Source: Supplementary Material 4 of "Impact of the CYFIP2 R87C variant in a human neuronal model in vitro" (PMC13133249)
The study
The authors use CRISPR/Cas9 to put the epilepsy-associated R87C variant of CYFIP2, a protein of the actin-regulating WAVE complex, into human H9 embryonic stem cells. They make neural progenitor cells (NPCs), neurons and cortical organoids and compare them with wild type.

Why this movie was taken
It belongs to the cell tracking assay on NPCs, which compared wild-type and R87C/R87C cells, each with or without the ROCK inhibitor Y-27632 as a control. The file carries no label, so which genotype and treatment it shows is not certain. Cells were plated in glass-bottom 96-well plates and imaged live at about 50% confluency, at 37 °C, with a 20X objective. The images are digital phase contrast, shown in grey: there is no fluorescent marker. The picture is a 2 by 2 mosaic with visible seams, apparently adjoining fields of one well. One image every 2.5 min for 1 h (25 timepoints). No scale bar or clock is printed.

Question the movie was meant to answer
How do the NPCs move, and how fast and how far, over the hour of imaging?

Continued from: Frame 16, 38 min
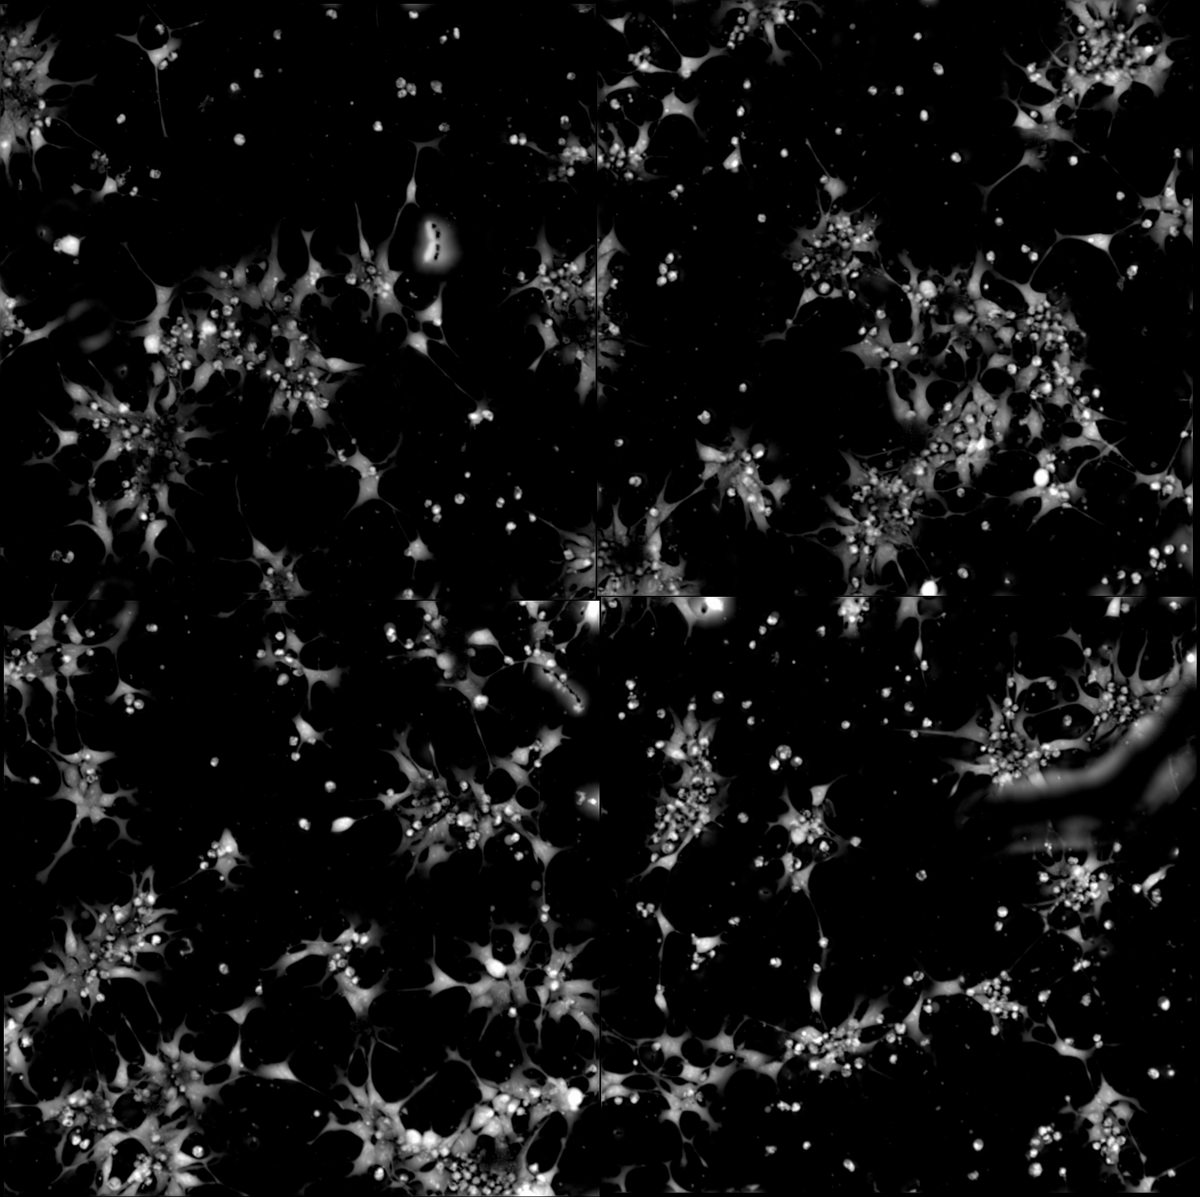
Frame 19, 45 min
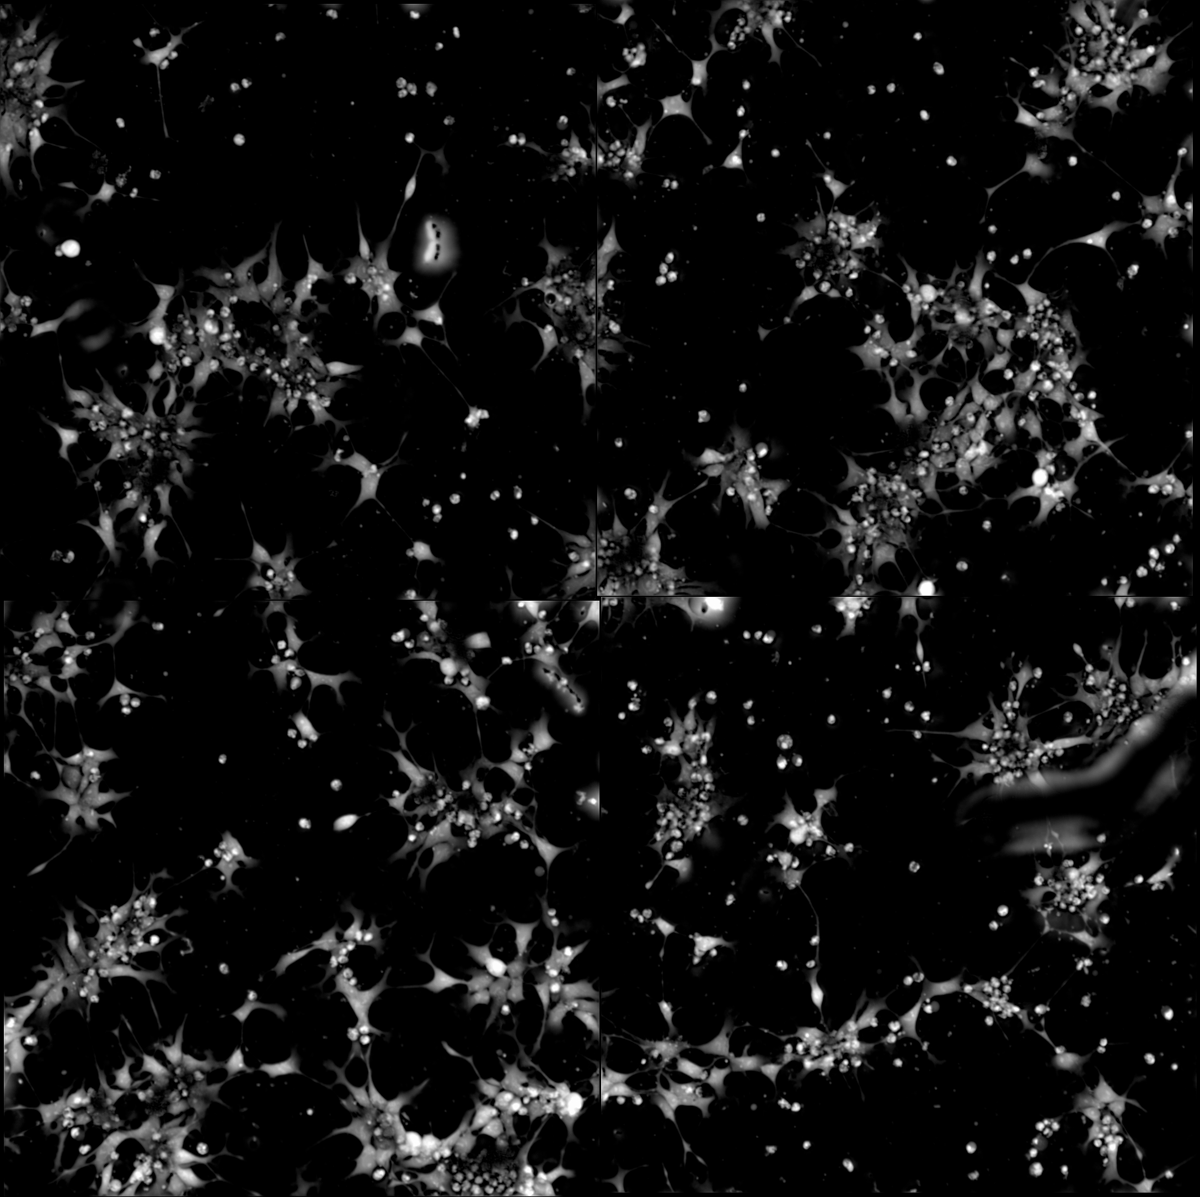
The progenitors keep sampling their surroundings with processes of very different lifetimes. A cell at the lower tip of the elongated central island extends a process within one 2.5-min step, straightens it, then partly draws it back. By contrast, the two straight processes in the gap between lower-left islands still stand, and the spike on the left rim of the lower-middle island, upright for half an hour, shortens only now. Quick retraction fits actin-driven probes whose adhesion fails to hold; the lasting ones have probably found a grip.

Some contacts are regained. The drop-shaped cell on the strand beside the tether moves down and broadens onto the chain it had lost by 38 min, and the flattened cell beneath it grows a fringe of short projections. At the lower-left junction, tissue now spans the two groups. The tethered cell between the two lower islands does not approach again: its body edges upward while the thread to the lower island stays unbroken. The lone cell below the bubble-like object continues toward the island, drawing its tail out further.

Two lone cells on the left become compact. One, oval since the start, loses its last process at about 40 min and is nearly round by 45 min. Contraction, loss of adhesion, early mitosis or death are all possible; neither cell divides.

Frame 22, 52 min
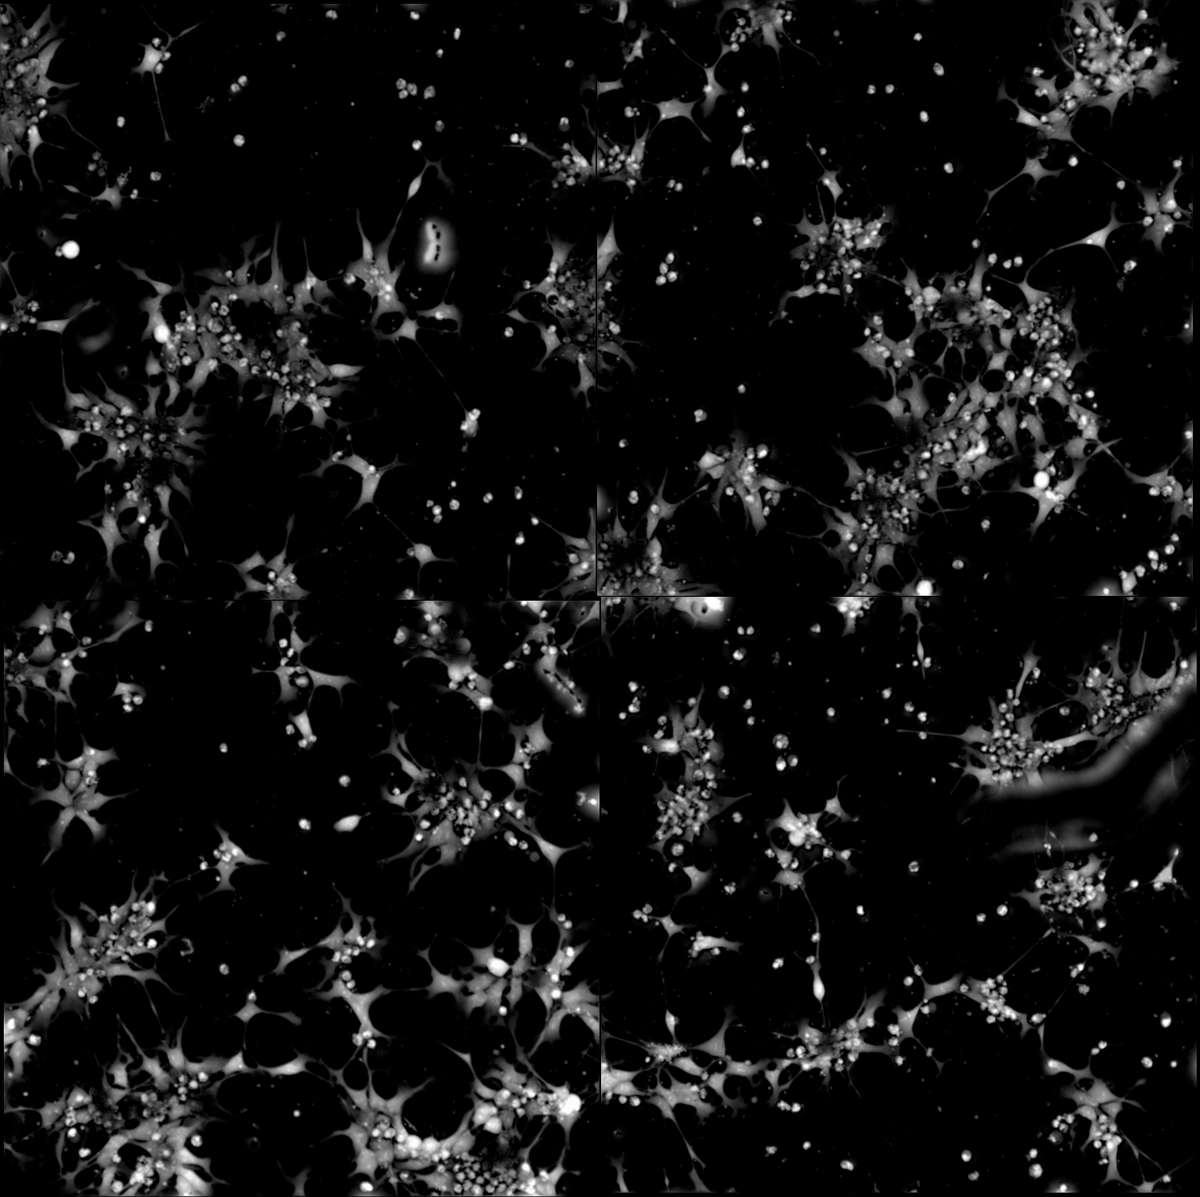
The progenitors are exchanging long, exploratory processes for broader local protrusions, so polarity changes faster than position. At the left, one island rim loses its thin upward spike and broadens sideways, while a small multipolar island pulls in its long lower arm and spreads a shorter, wider one. The process at the tip of the elongated central island is withdrawn within one 2.5-min step, leaving a compact cell against the rim. Weak tip adhesion and actomyosin contraction would explain this, with Arp2/3-driven spreading probably rebuilding the edge elsewhere.

A bridge also fails: at the far left, the lone cell capped by three round bodies has been joined to the island above by a thin, taut strand, which parts at about 50 min, and the cell then begins to draw in its arms. Below the bubble-like object, a rim cell elongates outward by a fraction of its length while the neighbouring traveller moves on toward the island; above it, the tethered spindle cell forks its tip without clear body advance. The cell between the two lower islands draws up slightly but keeps a fine thread to the lower one.

Among the lone cells on the left, one that had become compact puts out processes again, which favours reversible contraction there. The one that rounded at about 40 min stays round and puts out none, so the two are probably in different states.

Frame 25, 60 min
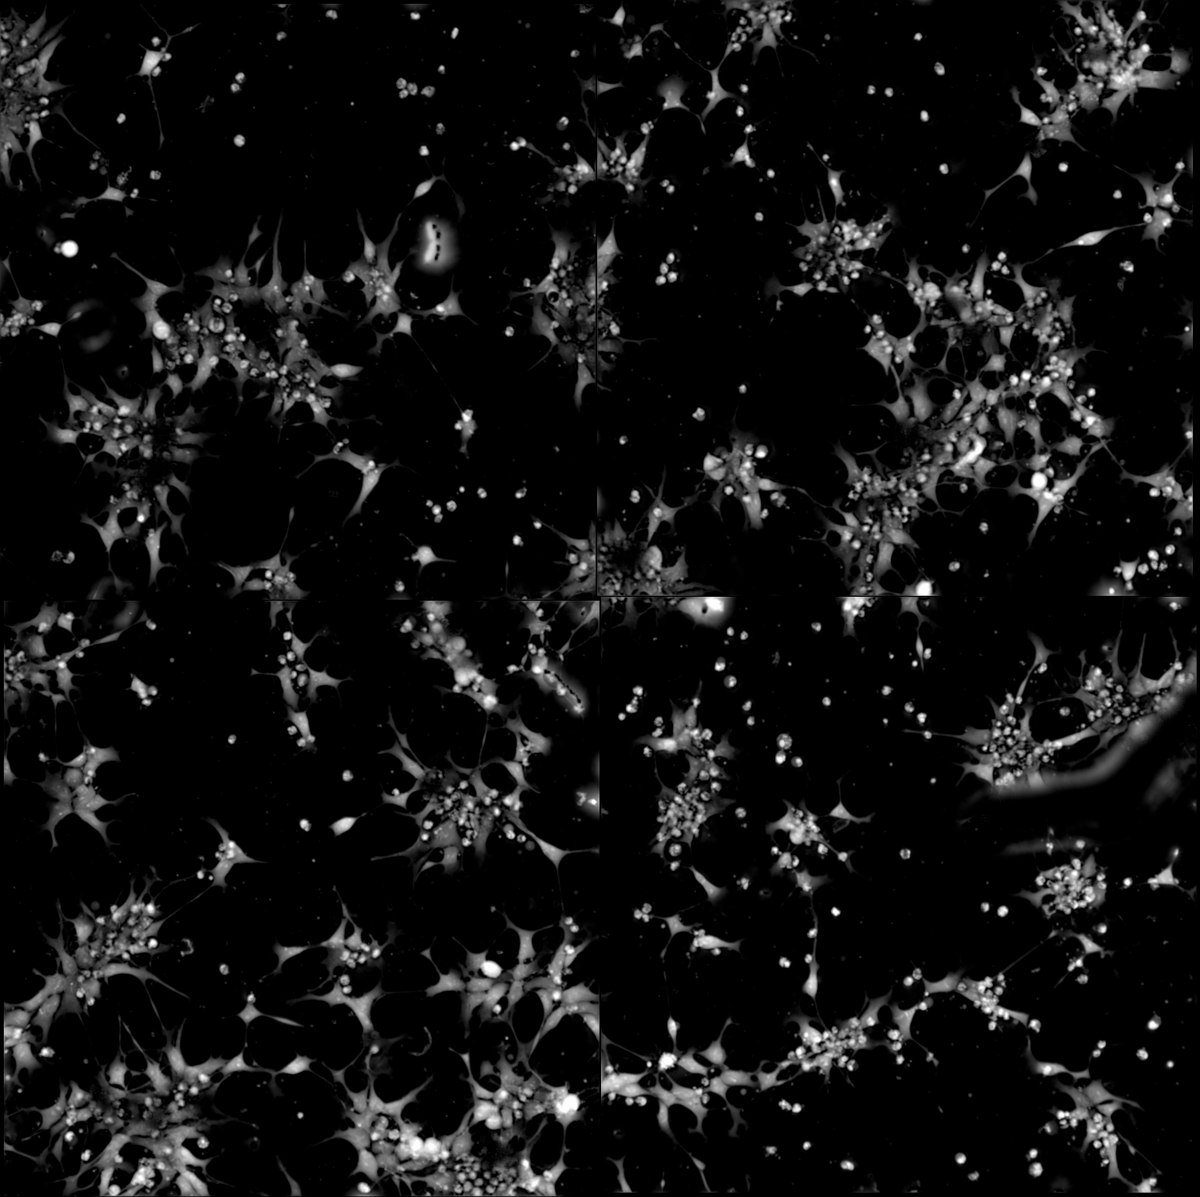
The progenitors end the hour still trading protrusion against retraction, with islands nearly where they began. Beside the strand-borne cell above the lower-left chain, a flattened, fringed cell gathers into a compact, bright body within about 5 min. This fits contraction with adhesion loss; early mitotic rounding is possible, but no cell divides. The cell capped by three round bodies, free of its bridge, also shrinks to a compact body. The elongated central island loses its sideward spike by 58 min, while the cell below it stretches outward into a tapered form.

Elsewhere polarity is redirected: a rim cell on the small island above the tether spreads between opposing processes, and a triangular lone cell near the upper-right islands lets go of one process and narrows into a spindle along the other two. The tethered cell draws up slightly again, and its lower thread, still clear and unbroken, lengthens to match. The lone cell below the bubble-like object now lies against its island, about two body lengths from where it started, with its tail still fixed to the small cluster.

Overall, weak tip adhesion, persistent cell-cell contact and rears that seldom let go probably keep most cells within about a body length. Free tips retract promptly but anchored tails persist, so contractility cannot be judged from retraction alone, and neither treatment nor genotype can be read from these shapes with certainty.

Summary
These neural progenitors crawl by cycles of protrusion, contact and contraction, while adhesion to neighbours holds most of them in islands. Branched actin built through WAVE and Arp2/3 probably drives the spreading edges, and myosin II the retraction, though phase contrast shows neither. From 0 to 15 min, rim cells reshape constantly but stay in place, and the outward-reaching cell beside the bubble-like object becomes suspended on a thin stalk. The tethered cell between the two lower islands hangs by fine processes, swings down to touch the lower island at about 30 min, then draws up from 38 min on an unbroken, lengthening thread. From 22 to 60 min the lone cell below the bubble-like object moves steadily to the island above, pulling out a long tail. Free processes come and go, some within one 2.5-min step, while one strand at the far left parts at about 50 min and its cell then shrinks. By 60 min most islands remain near their starting positions, and no division is clearly seen.

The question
The movie answers this partly. The progenitors extend processes, shift the body part-way, then retract or redirect. Nine cells I followed, mostly lone or tethered, ended from about 0.2 to 2 body lengths from their starts after correcting for stage drift, with a middle value near 0.7; their paths were longer, about 0.7 to 2.5. The lone cell below the bubble-like object went furthest, about two body lengths. These few cells are not a population average, and speeds in micrometres need a scale.

The unlabelled sister movies help with treatment. Thin strands are about four times longer in total per cell area here than in two of them, and about twice as long as in the third. In other cells, the ROCK inhibitor Y-27632 gives elongated trailing ends (PMC4848558) and multipolar shapes (PMC7380942). This well therefore looks more like a ROCK-inhibited one than an untreated one, but it is also the most crowded, and genotype could contribute. R87C makes the WAVE complex easier to activate in melanoma cells (PMC7348743), but the movie cannot show whether these cells carry it.

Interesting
First, process extension is uncoupled from body movement: long spikes form and vanish while the body stays put, one of them standing for about half an hour. Progenitors may probe for adhesion before committing to move. I am fairly confident of the behaviour, less of its cause. Labelling actin and paxillin and varying laminin density would test it.

Second, cell bodies advance while their tails stay fixed, as if front and rear were poorly coupled. The trailing thread of the lone traveller grew by about half, without breaking. Slow rear release under ROCK inhibition would explain this; strong adhesion at the tail tip could too. Confidence is moderate. Cutting tails by laser, or washing Y-27632 out during imaging, would separate these.

Third, one lone cell at the left loses its last process at about 40 min and is still round at 60 min, unlike compact cells that respread. Mitosis, detachment or death are all possible, so confidence in any one is low. A histone reporter with a caspase dye and longer imaging would decide.

